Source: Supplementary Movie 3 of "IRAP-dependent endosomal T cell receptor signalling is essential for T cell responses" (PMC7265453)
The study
The authors use human Jurkat T cells and mouse T cells to ask where the CD3ζ chain of the T cell receptor is held inside cells, and what the endosomal protein IRAP does in receptor trafficking and signalling.

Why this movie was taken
It is one of two movies of IRAP-knockout Jurkat T cells; two companion movies belong to the same live experiment. Raji B cells loaded with the superantigen SEE, which makes T cells respond to them, were seeded in a chamber. IRAP-knockout Jurkat cells expressing a GFP-tagged CD3ζ reporter were added under the microscope and recording began immediately. Green is CD3ζ-GFP. Blue is CellTrace Violet, a dye given to both Jurkat and Raji cells, so blue alone does not tell them apart. Single panel, live confocal imaging. The printed clock (h:min) runs from 00:00 to 00:37 over 38 frames, about one per minute. No scale is given.

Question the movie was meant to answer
In a T cell lacking IRAP, where is CD3ζ when the cell touches a Raji cell (the contact is called the immune synapse), and does its distribution at the contact, at the cell surface and inside the cell change over time?

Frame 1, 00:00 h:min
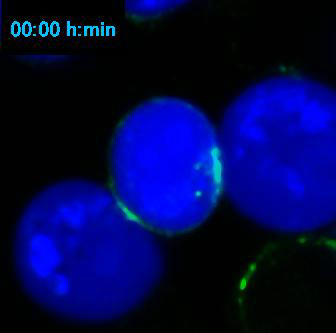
The T cell receptor signals through CD3ζ, whose cytoplasmic tail is phosphorylated by Lck and then recruits ZAP-70. SEE on Raji MHC class II binds the receptor's Vβ chain and so engages Jurkat cells without a specific peptide. In T cells generally, receptors gather at the synapse by moving within the plasma membrane and by delivery from endosomes, which swing toward the contact with the centrosome. IRAP marks an endosomal compartment, so its loss tests whether that compartment holds back a CD3ζ reserve and shapes how CD3ζ is supplied to the synapse.

The central, smaller cell is the knockout Jurkat cell, identified by its CD3ζ-GFP. The two large neighbours without a clear reporter rim are probably Raji cells. This T cell has already polarised its receptor: CD3ζ forms a dense plaque facing one Raji cell and a smaller patch against the other, while the rest of its surface carries only a thin rim. Because the Raji cells lack the reporter, two overlapping labelled membranes cannot explain the enrichment, so early receptor clustering is likely, though one frame cannot show how it arose. Only a few CD3ζ spots lie inside, just behind the larger plaque, probably endosomes. A second reporter-positive cell nearby, without evident CellTrace, carries CD3ζ in patches along its edge.

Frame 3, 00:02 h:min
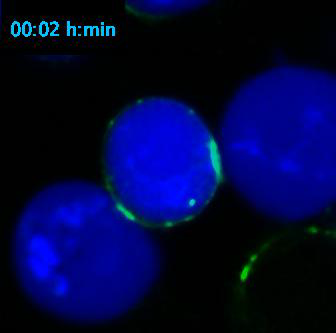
The T cell holds its receptor polarised toward both Raji cells, and the stability over two minutes suggests engaged receptors that are anchored, not a chance touch. The main CD3ζ plaque stays dense and becomes one tapered band, tilting as the T cell shifts slightly against its partner; the smaller patch on the other Raji cell also persists.

Inside, the faint CD3ζ spots behind the plaque are still there at one minute but gone at two, while one bright spot remains and now lies farther from the plaque, near the cell edge. The faint spots could be endosomes that fused with the synaptic membrane, but they may simply have left the optical section, since both the T cell and the Raji cell facing the plaque changed position or orientation. Meanwhile the thin surface rim has become more punctate away from the contacts, so CD3ζ there is probably in small clusters, although the new section could also reveal them.

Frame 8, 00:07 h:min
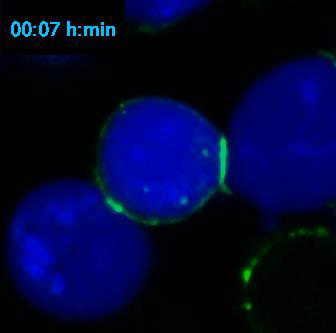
The T cell remodels its main contact into a flat synapse that it holds under load. The CD3ζ plaque thickens at three minutes, then at four buckles into a cup on a blunt protrusion toward the Raji cell. By five minutes it is a straight, dense plate, and it stays so to seven. Actin probably drives this push and flattening, as in other T cell synapses. The T cell now tapers toward the plate while the Raji cell has shifted, so adhesion is probably resisting a pull; a short CD3ζ-bearing membrane tail trails from the plate's lower edge.

Inside, a loose group of faint CD3ζ spots lies behind the cup at four minutes and is gone at five, just as the plate flattens. They are probably endosomes and could have fused, but the section also changes, and one spot is back behind the plate at six to seven. The bright spot near the cell edge persists without moving to the synapse, and a second spot sits deeper from three minutes, apart from a faint spell. The internal pool remains sparse, but only a wild-type comparison can tie that to IRAP loss. The smaller patch persists, and the rim's earlier punctate look has not progressed.

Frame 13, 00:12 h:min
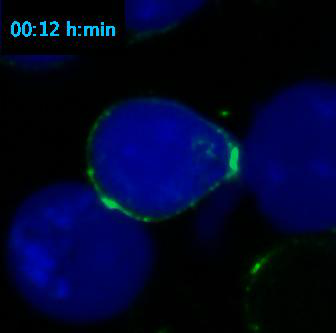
The T cell's main synapse holds as a flat plate until nine minutes, then narrows from its upper edge. At ten minutes the edge of the CD3ζ plaque folds back onto the cell flank, at eleven a patch separates there, and by twelve the dense plate is roughly half its former length. The T cell meanwhile draws into a cone about 15% longer than at seven minutes, and the Raji cell shifts and puts out a dim CellTrace-filled lobe beside the contact. The contact is therefore probably peeling under load while its core stays anchored; inward receptor transport alone would not explain the detached patch. At twelve that patch has given way to faint beads, and a CD3ζ-bearing particle lies outside, possibly shed membrane, though its origin was not captured.

A loose group of CD3ζ spots, like the brief one at four minutes, sits behind the plate from eight minutes and now lasts to twelve. These are probably endosomes around a polarised centrosome, but whether they deliver or retrieve receptor remains unclear. The bright spot near the cell edge gives way at eight minutes to a blur beside new clusters on the adjacent rim; it may have reached the membrane, or left the section. The smaller synapse persists, and at twelve a thin CD3ζ line strengthens beyond its patch.

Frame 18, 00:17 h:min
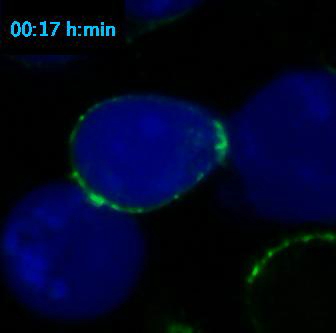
The T cell's main synapse loses its dense plaque and then partly rebuilds it. At thirteen minutes the CD3ζ plate gives way to a cluster of spots at the cone tip, and by fourteen these are faint and scattered. One brighter spot stands out at fifteen to sixteen, and at seventeen an uneven, curved band reappears, at least as long as the plate at twelve but less dense. The receptors may have broken into clusters and gathered again. The tip is blunter by then, but the cell as a whole keeps lengthening and is at its most stretched around seventeen minutes, so the regrouping does not need the pull to ease. CellTrace detail inside both the T cell and this Raji cell changes at thirteen, so a tilted contact leaving the section could explain much of the loss. The regained length shows that the earlier narrowing was not progressive detachment.

The smaller synapse keeps its dense patch and the thinner CD3ζ line beyond it, which argues against bleaching or general receptor loss. The internal CD3ζ spots fade together with the plaque and return weakly with it, so they give no evidence of delivery. The neighbouring reporter-positive cell still carries the beaded CD3ζ rim it has had since the start, now in a longer continuous arc.

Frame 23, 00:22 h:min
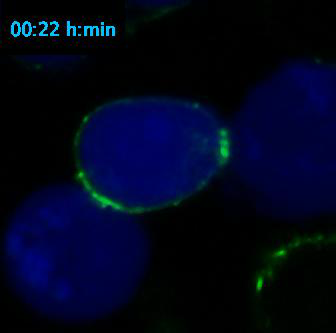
The T cell is consolidating both synapses. At the main contact, the uneven, curved CD3ζ band straightens by nineteen to twenty minutes into a compact plate, slightly shorter than at seventeen and with its brightest cluster toward the lower end. The cell end behind it becomes rounder, yet the cell remains almost as elongated as at seventeen minutes, so the receptors are probably regrouping against the Raji cell while the pull persists. At the second contact, the focal patch gives way from about twenty minutes to a longer, more continuous CD3ζ band, suggesting that more of this interface is engaged, although a small rotation could also reveal it. Two clusters on the flank between the synapses fade without visibly travelling to either.

Faint CD3ζ remains behind the main plate but neither builds up nor empties, so surface rearrangement could account for this remodelling without visible endosomal delivery.

The neighbouring reporter-positive cell straightens its beaded edge by twenty minutes, then buckles inward, leaving separated CD3ζ clusters at twenty-two. Its cortex is probably reshaping, and with no partner visibly touching this edge, synapse formation there is unproven.

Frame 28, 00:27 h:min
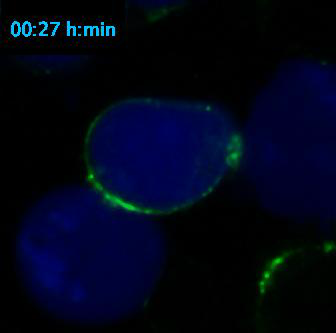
The T cell keeps both synapses engaged but remodels them differently. At the main contact, the compact CD3ζ plate loosens from about twenty-four minutes into a thicker, mottled patch, with bright clusters around dimmer gaps by twenty-seven. The contact has probably ruffled or tilted, so that more of its face lies in the section; receptor-bearing vesicles pressed against the membrane could look the same. At the second contact, the irregular CD3ζ band becomes smoother and more continuous, consistent with closer apposition to that Raji cell. The main Raji partner drifts away and the T cell and second Raji cell follow it by about the same distance, while the T cell keeps its stretched length. Both adhesions therefore hold, and the T cell links its two partners into one moving unit.

The faint CD3ζ group behind the main patch becomes more diffuse as the patch widens. That could reflect delivery, but no spot is seen reaching the membrane, and focus could also account for it. A very faint haze inside the second synapse is too weak to show endosomes redirecting there.

The neighbouring reporter-positive cell smooths its buckled edge, and its CD3ζ clusters form a beaded arc, so the buckling was transient.

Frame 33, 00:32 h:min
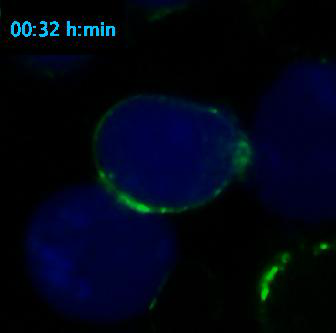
The T cell keeps both Raji contacts and condenses the receptor already at the second. There, the smooth CD3ζ band gathers from about thirty minutes toward one end as a short, thick plaque with a thinner flank, while the signal summed over the contact hardly changes, so this is redistribution within the contact and not visible new supply. Lateral clustering could produce it, although a slight tilt might also thicken the band. A small CD3ζ spot lies just inside the thinner end by thirty-two minutes, possibly an endosome, but its direction of travel is unknown.

At the main synapse, bright clusters fade into a more even patch continuous with haze in the tapered cell end. The peaks dim but the patch spreads, and its summed signal does not fall over this interval. This fits receptor dispersing or an oblique contact better than a large loss to internalisation.

The neighbouring reporter-positive cell merges its beads into fewer, larger CD3ζ clusters, then an elongated streak. Without a visible partner, this remains clustering rather than a proven synapse. A thin CD3ζ line also strengthens along the second Raji cell's far edge, perhaps marking contact with another, very dim reporter-positive cell.

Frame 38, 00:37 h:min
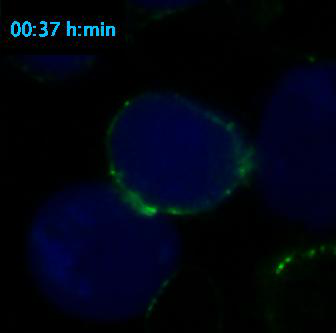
The T cell ends the recording still engaged with both Raji cells, its main synapse now looser than its second. At the main contact, CD3ζ dims from about thirty-four minutes into a broad, ragged patch on a blunter cell end, possibly as the receptor-bearing membrane ruffles and spreads. At the second synapse, the plaque also dims and most of it blurs into a thicker band, leaving one bright, hooked end, so this interface may be folding or tilting. Both contacts and the neighbouring cell lose signal at the same time, so a shift of the section probably explains much of the fading, and it is not evidence of internalisation; no internal store builds up. The T cell also shortens somewhat, so its stretch is easing. The small spot inside the second synapse stays near the thinner end, giving no evidence of delivery to the plaque.

The neighbouring reporter-positive cell abruptly replaces its CD3ζ streak with beads at thirty-four minutes as its edge retreats, so the earlier merging was not stable, although focus may contribute. The line along the second Raji cell lengthens and becomes beaded beside a faint cell outline, strengthening the case for another contact.

Throughout, this knockout cell shows CD3ζ mainly at its surface and contacts, with few internal spots; attributing that to IRAP loss requires wild-type cells.

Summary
T cells concentrate receptors at a synapse by moving them within the membrane and, as known from other work, by delivering them from endosomes. This IRAP-knockout Jurkat cell has CD3ζ clustered against two probable Raji cells from the first frame. At its main contact, the plaque buckles at four minutes and becomes a dense, flat plate from five to nine. The plate narrows while the cell draws into a cone, probably under pulling load, and its signal scatters at thirteen to fourteen minutes, perhaps partly through tilt. An uneven band returns by seventeen, when the cell is most stretched, compacts by twenty, then loosens into a mottled and finally ragged patch by thirty-seven. The second contact starts as a small patch, gains a thin extension from about twelve minutes, becomes a band from about twenty and gathers into a plaque from about thirty. A thin, partly beaded CD3ζ rim persists elsewhere. Only a few internal spots appear; loose groups lie behind the main contact at the start, at four minutes and from eight to twelve, then become diffuse.

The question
The movie answers this partly. CD3ζ lies mainly at the contacts (0, 7 min), with less on the remaining surface and sparse, probably endosomal spots inside. Its contact distribution changes clearly: the main synapse goes from plate to looser patch (7, 17, 27, 37 min), while the second gains signal by about half to 22 to 32 minutes, then dims with the whole field. The surface rim persists, with shifting clusters. Internal spots vary between discrete (7 min) and diffuse (17, 27 min), without a large store forming or visibly emptying into a synapse. A review by the same authors describes wild-type synapses fed from the internal pool and knockout synapses as rather static and supplied mainly from the plasma membrane (PMC7606930). The sparse interior here fits that; the contacts themselves are remodelled repeatedly. In one of the two companion movies, presumably wild-type, a T cell keeps a large internal CD3ζ cluster close to its contact, and the second knockout movie again shows mostly plate and rim. Dimming dye, focus shifts, a near-saturated early plate and single cells limit comparison of amounts, so this movie alone cannot show IRAP's role.

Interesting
First, the T cell keeps two synapses while the relative prominence of CD3ζ shifts toward the second (0 versus 32 min). Most of the main contact's loss comes abruptly at thirteen to fourteen minutes, when the section also changes. The synapses may compete for receptor, or tilt may mimic this. I am moderately sure of the shift and unsure of competition. Volumetric imaging with photoactivated CD3ζ at one contact would test transfer.

Second, the main plate flattens while the cell tapers toward it, then narrows and re-forms without the cell shortening (7 to 17 min). Later the two Raji cells and the T cell drift together as one unit. Tension may regulate receptor clustering; confidence is low. Traction or micropipette force measurements, with actin and myosin inhibition, could test this.

Third, the neighbouring reporter-positive cell lacks evident CellTrace and repeatedly rearranges CD3ζ clusters along an edge without a visible partner (17, 27, 37 min). Reporter-positive cells in the two presumably wild-type companion movies also lack the dye, so it could belong to an undyed population of unknown genotype, or be an unevenly dyed Jurkat cell; its clusters could be spontaneous or face a partner outside the section. I am sure of the clusters, not their cause. Imaging its full volume with a calcium or ZAP-70 reporter, with and without SEE, would help.

